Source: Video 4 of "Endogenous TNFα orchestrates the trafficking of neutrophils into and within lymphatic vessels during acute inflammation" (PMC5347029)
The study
The authors inflame the cremaster muscle of living, anaesthetised mice, film neutrophils by intravital confocal microscopy, and test what the cytokine TNFα and several other molecules do in their dealings with lymphatic vessels.

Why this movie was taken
It is the isotype control antibody condition, for comparison with a TNFα-blocking antibody. A LysM-GFP mouse (GFP-bright cells are mainly neutrophils, green) was injected with complete Freund's adjuvant plus antigen, and with control IgG1 4 h later. Anti-LYVE-1 labels lymphatic endothelium (red); anti-PECAM-1 labels endothelial cells (blue). It is a 3D reconstruction in a single panel. In part of the movie only selected neutrophils are shown, isolated as computed green surfaces, with the red made more transparent; coloured lines are their tracks (colour bar: time, purple to yellow) and straight pale lines or arrows show overall displacement. The methods give one stack per minute for about 90 min, from about 6 h after stimulation; no clock is printed. Scale bar 50 µm.

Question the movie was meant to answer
How do neutrophils associated with the lymphatic vessel move, and what are their paths like in the control condition?

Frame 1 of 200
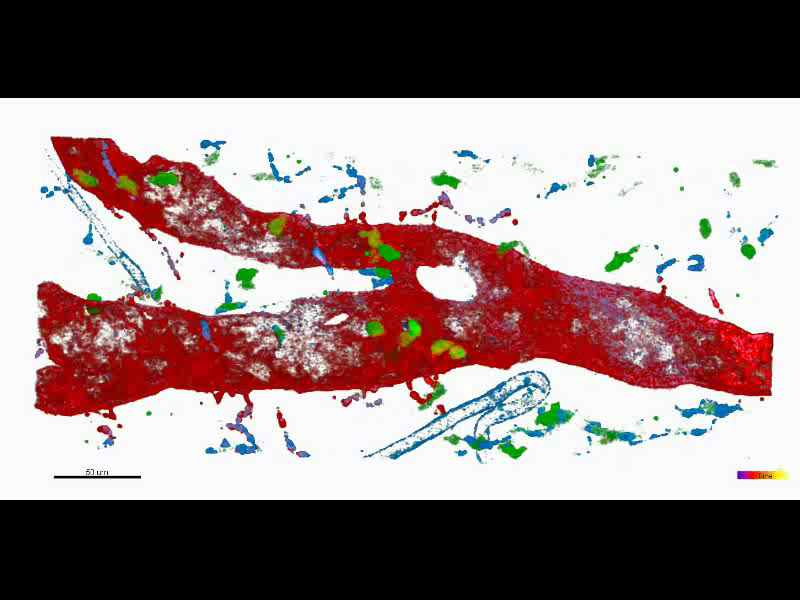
Inflamed cremaster muscle is draining through a lymphatic vessel whose LYVE-1-positive endothelium forms two branches, roughly 30–45 µm and 45–70 µm wide, joined into one trunk. Lymphatics take up tissue fluid and carry it, with emigrating leukocytes, toward draining lymph nodes. The narrower PECAM-1-positive, LYVE-1-poor tubes alongside are blood microvessels, the route by which neutrophils enter inflamed tissue. Small LYVE-1-positive fragments beside the lymphatic may be macrophages, which can also carry this marker.

Adjuvant plus antigen has provoked this recruitment, and LysM-GFP cells, mainly neutrophils, are out in the tissue. The marker on the time bar already sits in the late part of the scale, so this opening view probably shows the response at about 7 h, not the start of filming at 6 h. Some cells lie in the interstitium, while about a dozen overlap the lymphatic. Several of these show GFP blended with LYVE-1, as expected if they sit within or behind the wall, but this view alone cannot prove they are in the lumen. The patchy LYVE-1 probably reflects uneven labelling or rendering, not holes in the endothelium.

In other work on adjuvant-inflamed tissue, neutrophils needed CCR7 to enter lymphatics and used CD11b and ICAM-1 to crawl inside them (PMC6546724). The control IgG1 should leave TNFα signalling intact, so the tracks will provide the baseline for speed, direction and persistence. A single frame cannot show migration.

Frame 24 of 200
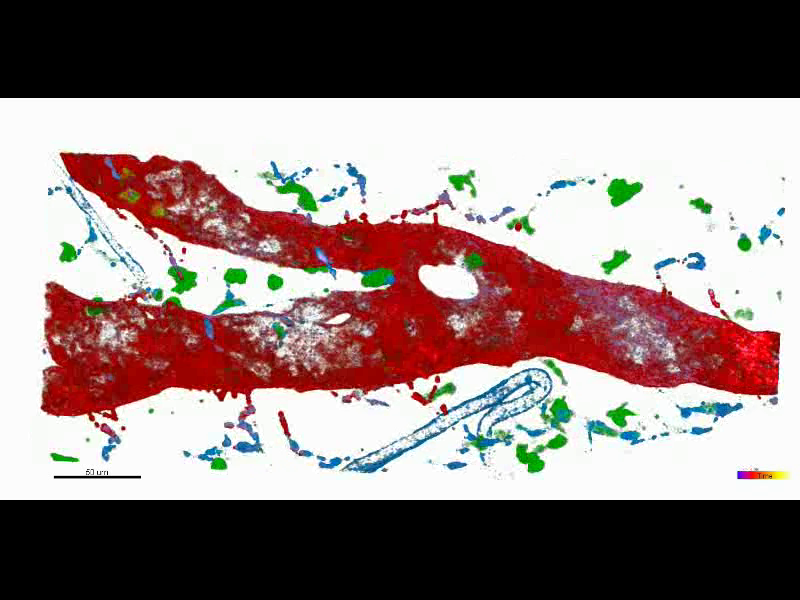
Neutrophils are patrolling both the inflamed interstitium and the lymphatic, while the vessel keeps its calibre and branching, with no visible contraction. The time marker first jumps back to its start, so the abrupt rearrangement after the opening view is not migration.

From that true beginning, visible LysM-GFP falls quickly: about 45 separate GFP objects become fewer than 30, and those on the vessel drop from about 14 to about five. PECAM-1 and LYVE-1 hold much steadier, so loss of focus alone is unlikely. Cells may be leaving the imaged volume, but the remaining interstitial ones also render smaller, so fading GFP probably contributes.

One strongly GFP-positive cell reaches the outer shoulder of the trunk, stretches along the wall, then moves about 25 µm toward the tissue opening at the junction. Its GFP is initially unmasked by LYVE-1, so it is more likely crawling on the near face than in the lumen. Another neutrophil beside the trunk bends and re-extends but hardly leaves its spot, as if probing matrix or local chemoattractant, probably by repeatedly resetting its actin-driven polarity.

The GFP-LYVE-1 blended group near the branch junction dwindles until few cells remain visible there. They may have crawled away or become hidden behind the wall, so this does not show drainage, and no unambiguous crossing into the lumen is visible.

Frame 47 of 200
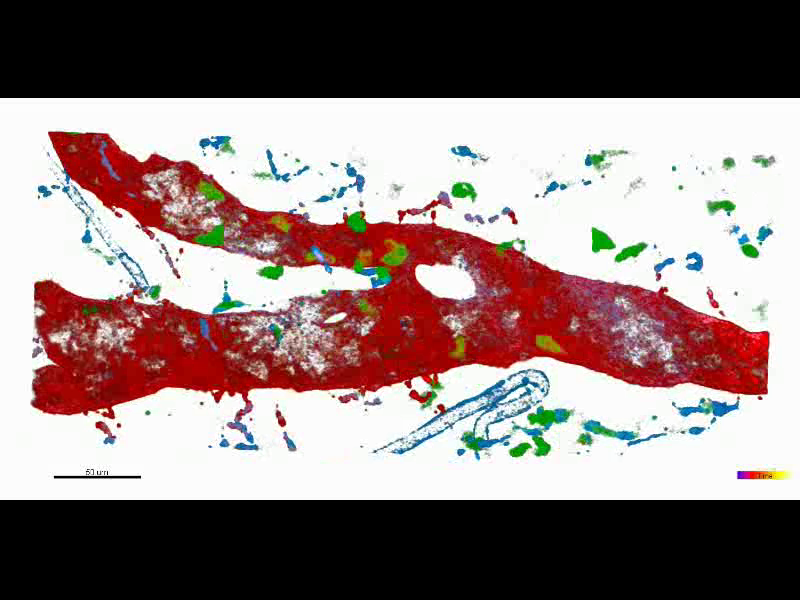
Neutrophils are redistributing from the interstitium onto the lymphatic, while the vessel keeps its shape and branching. The row of LysM-GFP cells between the two branches thins to roughly one clear cell. One reaches the inner margin of the lower branch, then a GFP cell overlaps that branch beside a PECAM-1-positive strip and is later no longer distinct there. That sequence fits crawling over, beneath or into the vessel, but it does not prove entry.

Meanwhile, GFP-LYVE-1 blended cells reappear along the upper branch, at the junction and on the trunk, so the earlier dwindling there was temporary. In the upper branch, they gather, change shape and separate again rather than being swept away together. This suggests active, integrin-supported crawling along the endothelium more than passive carriage by lymph, although blending alone cannot place them in the lumen. TNFα may be helping by priming the endothelium, but only the antibody comparison can test that. Net direction awaits the tracks.

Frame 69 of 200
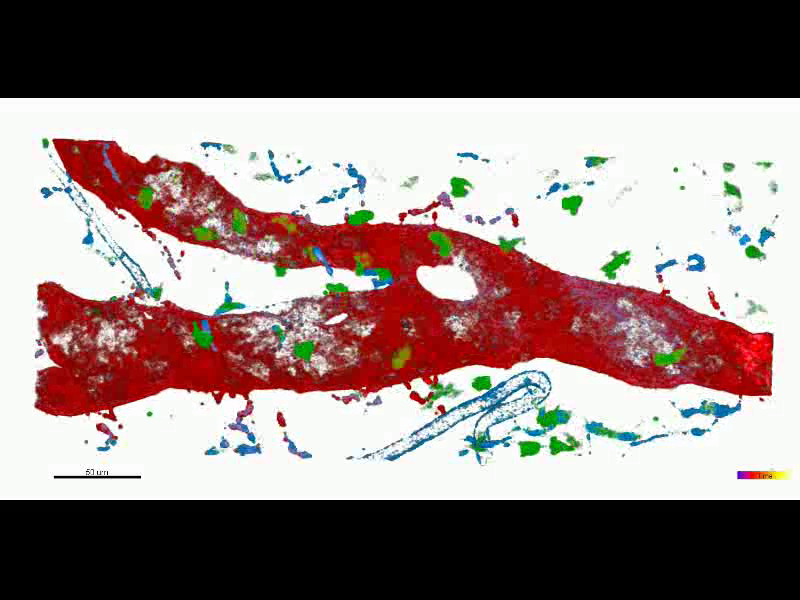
Neutrophils crowd the branch junction, then cross from the upper to the lower branch along the narrow LYVE-1-positive bridge beside the tissue opening. Two cells blended with LYVE-1 pass at different times, each drawn out to about 20–25 µm in the passage, and brighter, unmasked cells follow much the same line, probably on the near face. They then stretch, bend and round up in the lower branch near the trunk. This piecemeal traffic fits slow, adhesion-supported crawling more than bulk lymph transport.

At that branch's outer margin, neutrophils may be leaving the vessel. One bright cell bulges over the margin with LYVE-1 around its tip, and a bright cell then lies just outside. Next, where a blended cell had been held near the wall, an unmasked one straddles the margin, trails a tail from it and gives way to a bright cell nearer the looped PECAM-1-positive microvessel. Loss of LYVE-1 blending fits outward crossing of the endothelium, but cells sliding over the outer face, or a change of identity between steps, remain possible.

Fewer interstitial cells stay visible, which could be departure or fading GFP.

At the very end every neutrophil returns at once to an arrangement already seen in the preceding interval, and the time marker steps back. This is a jump in playback, not migration.

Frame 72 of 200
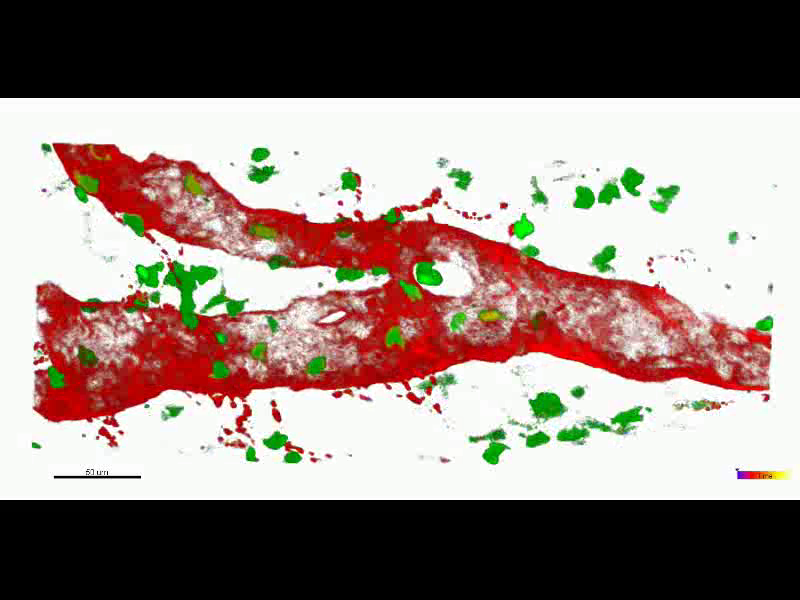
The neutrophils do not measurably move in this interval. Their abrupt rearrangement and the loss of the PECAM-1-labelled microvessels come with a display change, probably a return to an early time point, so they are neither rapid migration nor vessel regression. After that, every LysM-GFP cell holds its place and shape while the LYVE-1 endothelium is rendered more transparent.

Through the thinned wall, a dim GFP-positive neutrophil in the trunk, just beyond the branch junction, becomes clearer without moving. It was already there, behind the near wall, so it could lie in the lumen or against the far side. This supports the earlier suspicion that masking by LYVE-1 caused some apparent disappearances.

Other neutrophils remain interstitial. One occupies the tissue-filled opening at the junction, and several touching cells form a branched cluster against the inner margin of the lower branch, perhaps a local gathering point beside the lymphatic. No tracks are drawn yet, so speed and direction remain open.

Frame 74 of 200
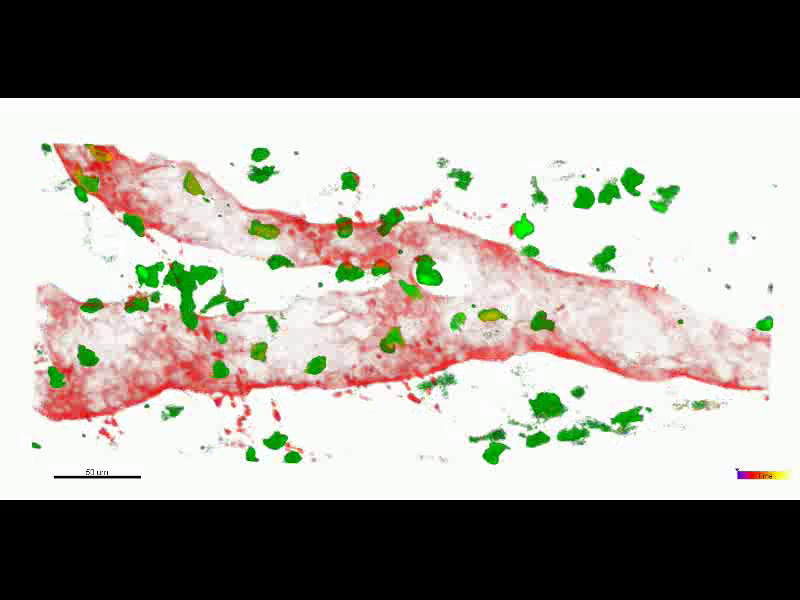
The neutrophils do not visibly move or change shape here. Only the rendering changes, as the LYVE-1 endothelium is made more transparent, which shows better where the cells sit. Cells that were dim or partly hidden, including one in the trunk past the junction, one near the far end of the lower branch and a pair along the upper branch near the junction, now show strong GFP in the same places. They therefore lay behind the near wall, in the lumen, within the wall or beneath the vessel.

A few cells in the upper branch and at the junction still blend GFP with LYVE-1, perhaps because they are pressed closely against endothelium, though optical overlap could do the same. The wall now looks continuous, supporting uneven labelling or rendering over real gaps.

The neutrophils associated with the vessel are spread along both branches and around the junction, while the trunk beyond is almost empty apart from a small GFP spot. That could mean local entry or retention, but flow direction is unknown and no tracks are drawn yet.

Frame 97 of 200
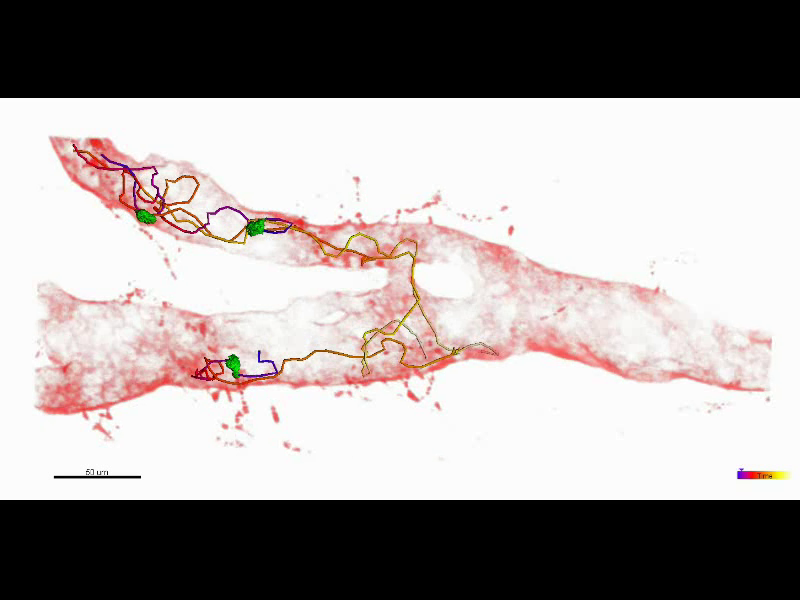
Three neutrophils now displayed as tracked surfaces are crawling along the lymphatic, and all of them reverse or bend within tens of micrometres. The other cells vanish only because they have been filtered out of the display.

After a static start, the cell near the far end of the upper branch travels roughly 45 µm to that branch's inner margin. The second goes about 10 µm toward the junction and turns back; the lower-branch cell does the same over about 15 µm, then retreats farther, changing shape. Such independent reversals argue against passive carriage by lymph and fit adhesive crawling, probably integrin-supported.

The full tracks, drawn in advance, are tangled and looping in their early-coloured parts. Only some become straighter late and finish near the junction: other paths end inside the upper branch, including one at its far end, so net progress to the junction is not shared by every tracked cell. The two paths that leave the upper branch cross to the lower one through the narrow LYVE-1-positive bridge beside the tissue opening rather than across it. That shared route suggests the lymphatic guides them, favouring a luminal or intramural position without proving it. Flow or a chemokine gradient might set the late direction.

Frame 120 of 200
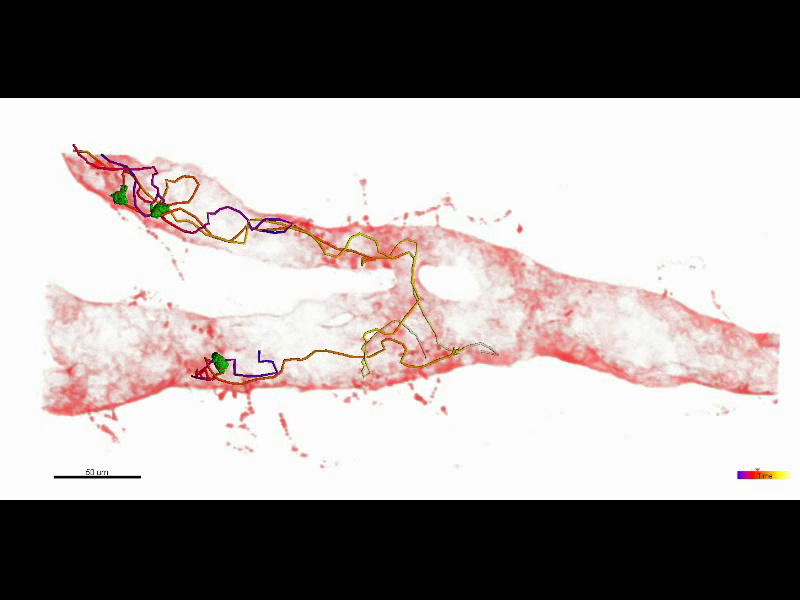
The selected neutrophils are still searching rather than advancing: the three present at the start all move away from the junction or circle. The one nearest the junction in the upper branch retreats nearly 60 µm along the wall, covering 10–14 µm per displayed step at first and then only a few, and lingers. The other heads to that branch's far end and disappears there, at the edge of the imaged vessel. It has probably crawled out of view, moving opposite to the net drift of the longest drawn paths.

Just before it vanishes, a further GFP surface appears in the middle of the upper branch, close to the retreating cell. It crawls about 20 µm toward the far end, turns, and comes back along the inner margin, extending lobes as it repolarises. It could be a neutrophil that has just entered the vessel there or one only now picked up by the segmentation, so entry is not shown.

The lower-branch cell backs up about 25 µm, then loops within roughly a cell length or two and starts to return.

Cells in one vessel segment thus move and reverse at different times, which argues against steady lymph flow carrying them. Adhesive crawling with repeated repolarisation fits better, and the lower cell's confinement could reflect a sticky or chemokine-rich patch. No directional cue dominates yet.

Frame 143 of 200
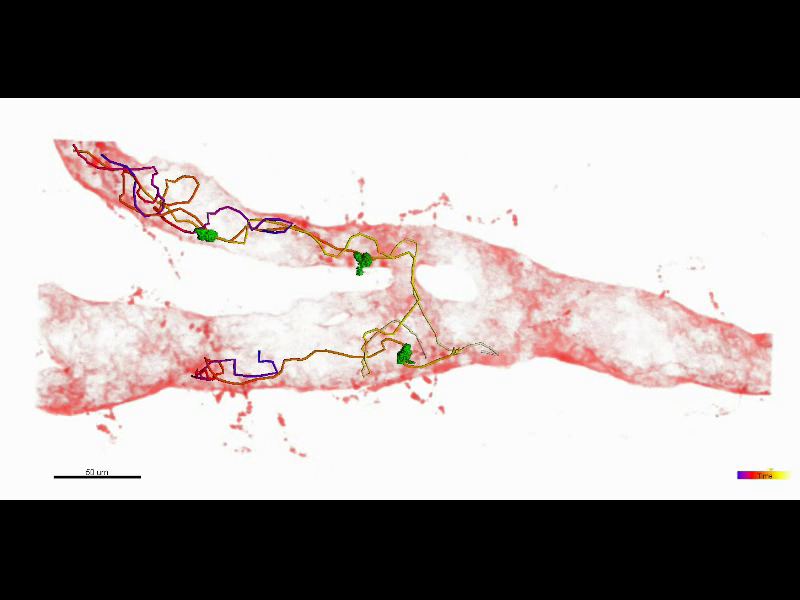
Some neutrophils switch from local searching to directed crawling toward the junction, and two of them do so almost together. The lower-branch neutrophil makes one last short reversal, then covers roughly 110 µm along its branch and turns once opposite the bridge. Within about one displayed step of its departure, one upper-branch cell sets off and travels about 150 µm, up to about 25 µm per step, then stalls beside the bridge and extends a lobe toward the inner margin, perhaps repolarising before a turn.

The cell it leaves behind does not join in. It makes a loop, returns almost to where it began and then drops out of the display, so its path ends in the middle of the upper branch.

Meanwhile another neutrophil appears at that branch's far end, where an earlier cell went out of view, and crawls about 90 µm down the branch with little searching. It may be that same cell returning or a new arrival.

Leaders in both branches converging suggests a shared cue centred on the junction or beyond, such as a chemokine gradient or weak flow biasing crawling. The looping cell and the stall argue against passive carriage, and fit adhesion with intermittent polarity. The tracked cells pass close together, so their identities rest partly on the tracking. TNFα's contribution still needs the blocked comparison.

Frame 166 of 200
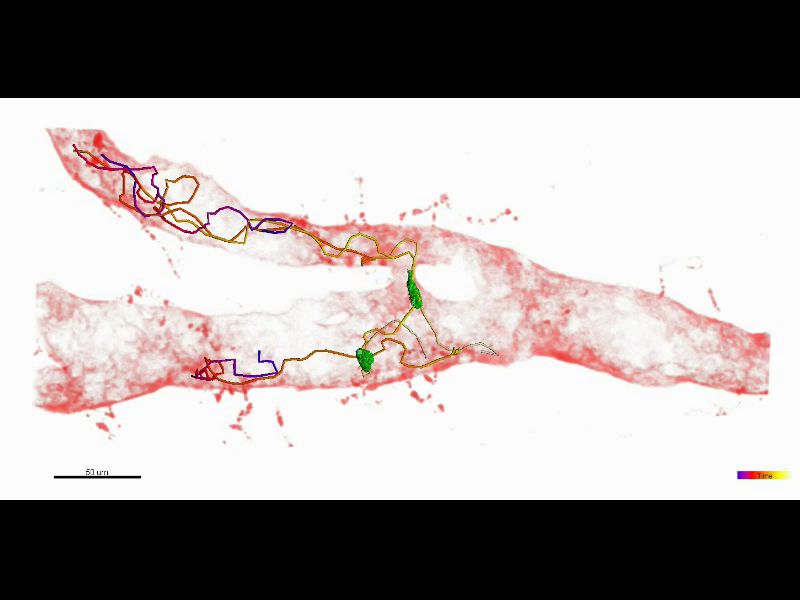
Both neutrophils now heading down the upper branch enter the LYVE-1-positive bridge, one after the other, and the leader completes the crossing into the lower branch. The leader first stays stalled beside the bridge, then stretches along it, crosses and rounds up again. The later arrival travels more than 100 µm, weaving between the branch's walls, and then elongates in the same passage. Taking the same route at different times suggests the endothelium guides them, through contact, adhesion or local chemokine, with the narrow passage perhaps favouring elongation. This strengthens the luminal or intramural reading without proving it.

After crossing, the leader turns away from the trunk and slows against the lower branch's outer side. Meanwhile, the lower-branch neutrophil advances about 35 µm toward the trunk, then lingers against the outer wall. These opposite headings weaken my earlier suggestion of one shared cue or flow bias, and fit independent, adhesive crawling.

The lower cell's surface then disappears beside the stretch of wall where, in the unfiltered playback, a blended cell gave way to an unmasked one straddling the margin. Outward crossing of the wall would explain both, though segmentation loss or departure from the imaged volume could too. Drainage is not shown.

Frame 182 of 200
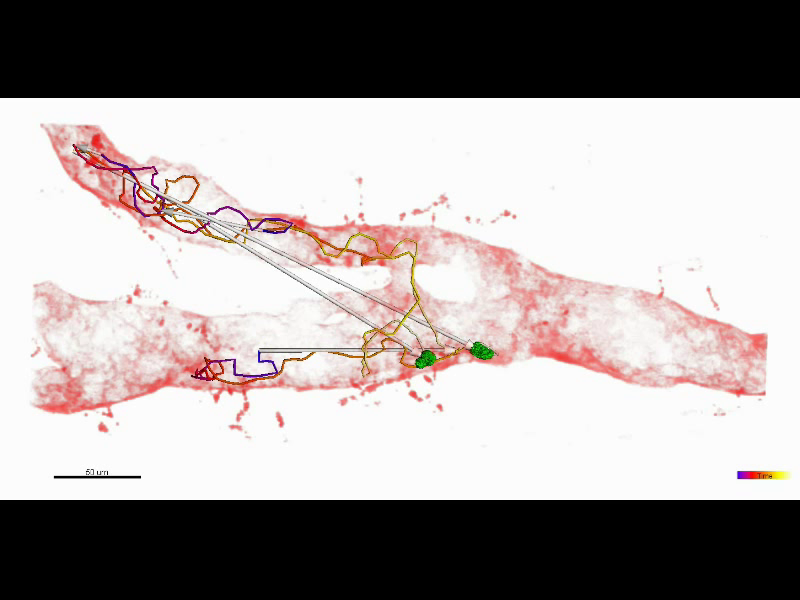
The two remaining neutrophils complete their crawl into the lower branch and come to rest about 30 µm apart along its outer wall near the trunk. The later arrival leaves the bridge, rounds up, elongates against that wall and advances, then slips back about 10 µm. The leader reverses its detour, returning about 20 µm toward the branch's inner side, then swings toward the trunk. This partly restores the case for a shared directional bias, though repeated turning and reshaping still fit adhesive, actin-driven crawling better than passive carriage.

The displacement arrows now separate five tracks. Net progress toward the trunk is roughly 260 µm for the later arrival, 180 µm for the leader and 115 µm for the lower-branch cell, against measured in-plane paths of about 350, 400 and 300 µm: fairly straight in the first, winding in the other two. The long arrows cut across the tissue gap, but the cells went round by the bridge. A fourth arrow of about 60 µm points away from the junction in the upper branch, and a very short fifth points to that branch's far end. Movement toward the trunk is therefore common among these cells but not universal.

The final stillness marks the end of playback, not arrest; TNFα's role needs the blocked comparison.

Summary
Inflamed muscle recruits neutrophils from blood, and some associate with the lymphatic that drains it. LysM-GFP cells occupied both the interstitium and a branched LYVE-1-positive vessel, whose calibre stayed stable. Frame 1 is a late time point out of order; filming starts at frame 2. Over frames 2–67 cells stretched, rounded, gathered and separated on the vessel rather than being swept along it, crossed between branches by a narrow bridge (frames 48–60), and apparently left across the outer wall (frames 54–62). Visible GFP objects fell from about 45 to 20, through departure, fading or both. Frames 68–69 repeat an earlier moment. The sequence then restarted, and a more transparent wall (frames 72–74) revealed cells lying behind the near endothelium.

Five tracks followed. Early cells searched and reversed; two of them never made progress toward the junction. From about frames 122–126, one cell in each branch ran toward the junction, and a third came from the upper branch's far end. Two upper-branch cells used the bridge (frames 148–168) and ended near the trunk. The lower-branch cell's surface disappeared before the end. No clock is printed; if this replay spans the roughly 90 min recording, in-plane path speeds averaged about 4–8 µm/min. Stop-and-turn movement fits adhesive crawling better than passive carriage. In other work, blocking CD11b or ICAM-1 reduced the speed and directionality of neutrophils crawling in lymphatics after adjuvant (PMC6546724).

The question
Largely answered for the tracked cells. In the control condition, selected neutrophils crawl actively along the lymphatic, on paths that range from looping to fairly straight. At frame 182 net displacements are about 260, 180 and 115 µm toward the trunk, with net-to-path ratios of about 0.7, 0.4 and 0.4. Two others are about 60 µm and under 20 µm, pointing away from the junction. Only a few chosen cells are tracked, so they may not represent the population. Luminal position is likely but not proven, and no drainage out of the field along the trunk is seen. In other work, TNFα promoted neutrophil entry and crawling (PMC6546724); this movie alone cannot test that.

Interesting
1. One neutrophil in each branch changed from searching to directed crawling within about one displayed step, while a neighbour kept looping. A developing chemokine gradient or altered lymph flow could cause this. Confidence is low, given so few cells. Test: track all cells while measuring flow with injected tracer beads, with and without CCR7 blockade.

2. Two tracked neutrophils took the narrow bridge, at different times, and none of the tracked cells crossed the tissue gap; untracked cells in frames 48–60 followed much the same line. The endothelium may confine or guide them. The shared route is clear; the mechanism is a guess. Test: optical sections through the bridge, plus ICAM-1 or integrin blockade.

3. Bright cells appeared outside the lower branch's outer wall just where blended cells had been held (frames 54–62), and a tracked cell was lost at that same place (after frame 159). Neutrophils may leave a lymphatic as well as enter it. Confidence is low to moderate, because a projection cannot separate exit from sliding over the surface. Test: cross-sections through that wall at shorter intervals, with individually labelled cells.

